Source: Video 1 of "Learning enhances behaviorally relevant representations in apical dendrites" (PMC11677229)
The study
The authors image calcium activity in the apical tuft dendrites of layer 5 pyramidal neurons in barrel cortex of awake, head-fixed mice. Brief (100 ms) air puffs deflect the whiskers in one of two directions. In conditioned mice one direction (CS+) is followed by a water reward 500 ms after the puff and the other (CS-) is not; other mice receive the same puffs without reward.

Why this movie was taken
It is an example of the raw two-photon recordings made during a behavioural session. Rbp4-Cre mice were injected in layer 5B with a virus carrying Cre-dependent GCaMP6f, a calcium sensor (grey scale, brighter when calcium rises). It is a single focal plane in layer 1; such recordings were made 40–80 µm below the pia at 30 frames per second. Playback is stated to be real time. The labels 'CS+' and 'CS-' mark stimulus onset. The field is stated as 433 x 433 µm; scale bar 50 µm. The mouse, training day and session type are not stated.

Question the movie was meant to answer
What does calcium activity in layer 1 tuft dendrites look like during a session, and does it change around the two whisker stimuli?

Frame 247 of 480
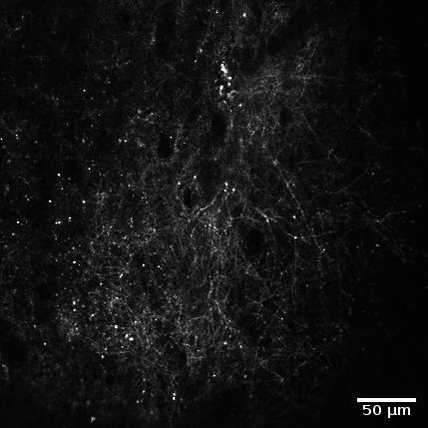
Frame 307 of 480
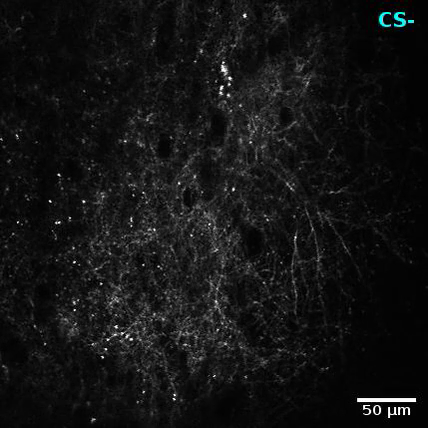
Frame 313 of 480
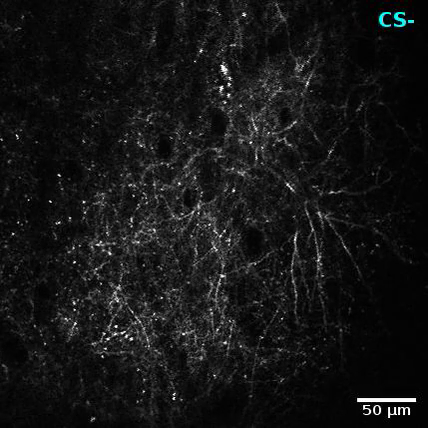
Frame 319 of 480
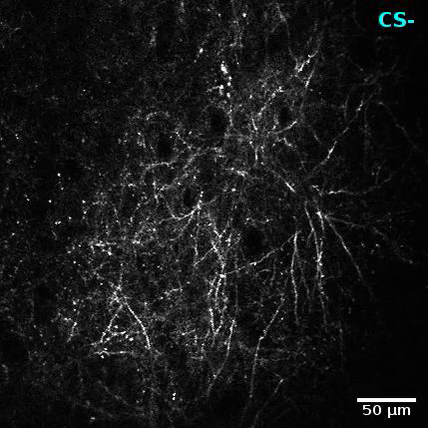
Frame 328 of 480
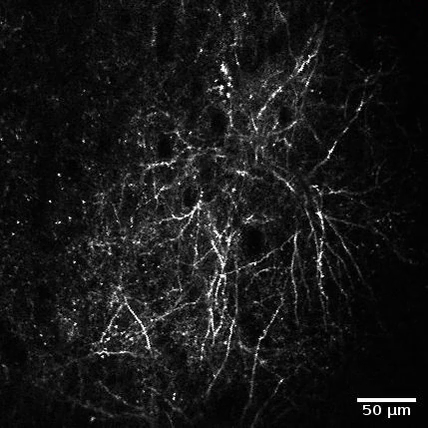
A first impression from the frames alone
A branch trio fires repeatedly in quiet periods but seems absent from every broad event. The trio is bright at about frames 232-247 (either side of the join) and 437-439, but cannot be traced along the same paths at the broad peaks (frames 70-82, 164, 328-343, 373). The curved branch lit under the small gap around CS- runs close by but follows a different path. Inference: the parent neuron may be inhibited or unrecruited when many tufts are active, or may be driven by a different long-range input. This complements the core set: some tufts follow the population, others are active only when it is quiet.

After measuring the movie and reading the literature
A tuft active at rest also joins CS- event
Three branches, probably one neuron's treetop, light up three times while neighbours are quiet, but also light briefly in one of the four broad events, hidden under brighter neighbours about 1.2 s after the CS- puff, so the cell is not silent whenever the population is active.

Among many layer 5 tufts that brighten after a whisker puff, the first reader noticed three branches that light only when the field is calm, and suggested that the parent neuron is inhibited when others fire. What follows concerns one putative tuft in one movie, with one trial of each stimulus.

The first half holds, in 3 of 3 quiet events. The movie is two segments joined at frame 240/241. The branches brighten together at about 229-238, 244-250 and 433-445, with further branches that move with them. A template of them steps up far more than shifted copies at each onset (z 18-22). It was built from the second and third events, so the first is the independent confirmation.

The second half fails in 1 of 4 broad events. By eye the branches are lost under bright CS- dendrites, yet the template steps up at frame 337, about 1.2 s after the label (z 11.5), in all seven parts. None of 1197 rotated, mirrored or shifted decoys does as well, and branches left out of the template rise too (z 9.1). Unmixing gives one component with a peak at 337 for 12 to 32 components, though not for 8. A small template from the first event alone is weaker there (z 3.4), and the size of the event is uncertain.

In the other 3 of 4 (CS+, the swell near 160, 373) no step was found where a half-size one would have been seen; a quarter-size one could be missed in CS+. The evidence for CS+ is not all one way: the plain regional trace rises, and the first-event template gives z 2.9, while three other templates find nothing. Drift and defocus do not explain these results.

The likeliest account is a spontaneously active tuft weakly coupled to the stimulus. Whether the 337 event was a late response or chance is untested, as are inhibition and inputs. Failing to respond on one trial is not suppression, so the reader's interpretation is not supported, though it is not excluded for the three other events.

The paper reports the class: most tufts were unresponsive on the first session and 'not silent', with rates and examples plotted, and selective tufts in Figs 3 and 7. In SCAPE Video 2, 4 of 14 components fire apart from the mean. The strong reading also has a precedent: a barrel L5 dendrite active between trials and suppressed during them (PMC7001879, Fig. 3A legend).

What would settle it is the tuft's demixed event rate inside and outside broad events over a whole session.

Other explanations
1. Active inhibition when others fire (~5%). For: not detected in 3 of 4 broad events. Against: it rises in the fourth; one trial per stimulus cannot tell suppression from not responding; no inhibition readout.
2. A separate long-range input active in quiet (~5%). Same evidence; inputs are untested.
3. The 337 rise is only crossing CS- dendrites (~4%, lowered from 10% after). For: crowded scene, level z ~5-6, E1-only template only z 3.4, NMF merges at K=8. Against: 0 of 1197 decoys match, held-out branches rise (z 9.1), all seven parts rise.
4. It also fires weakly in CS+ (~15%; compatible with the main reading). For: ROI rise, E1-only z 2.9, quarter-size step could be missed. Against: full, E2-only, E3-only and held-out templates find nothing.
5. Focus loss in broad events (<3%). Against: no lateral shift, unchanged spot sharpness; purely local axial motion is not excluded.
6. More than one parent neuron (~10%, compatible). For: single plane, branch ratios vary. Against: joint onsets four times.
Numbers are not exclusive.

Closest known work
PMC7001879 (opened by keyword; Lacefield et al.): closest. Barrel-cortex L5 tuft dendrites; Fig. 3A legend describes a single dendrite that responds preferentially between trials 'and is suppressed during the trial', in a continuum of pre-trial to trial preference. Same layer, region and the strong form of the claim; differs in task (pole, lever) and in averaging over trials. Left as new: only this one example, relative to population events rather than trial epochs, on single trials.
PMC11677229 (source, opened): unresponsive but spontaneously active tufts; not sorted by population coupling.
PMC7616379 (opened by keyword): L2/3 non-coding cells preferentially suppressed in whisker processing; different layer and method.
PMC6974354 (opened by keyword): V1 L5 transients are tuft-wide; supports one tuft acting as a unit.
PMC6450901, PMC13171287 (not opened, abstracts): strongly and weakly population-coupled neurons, other areas and species.

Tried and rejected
ROI minus ring: rises in CS+ and CS-, contaminated by crossing dendrites, not decisive. Window-averaged template: blurred the brief 337 event (z 0.7) and gave CS+ z 2.4. Both replaced by per-frame steps with shifted nulls, sub-parts, injection and NMF, then decoys and held-out branches. NMF at K=8 does not isolate the tuft. E1-only template is noisy and disagrees in part. Drift and defocus rejected. First Video 2 script ran out of memory, redone.

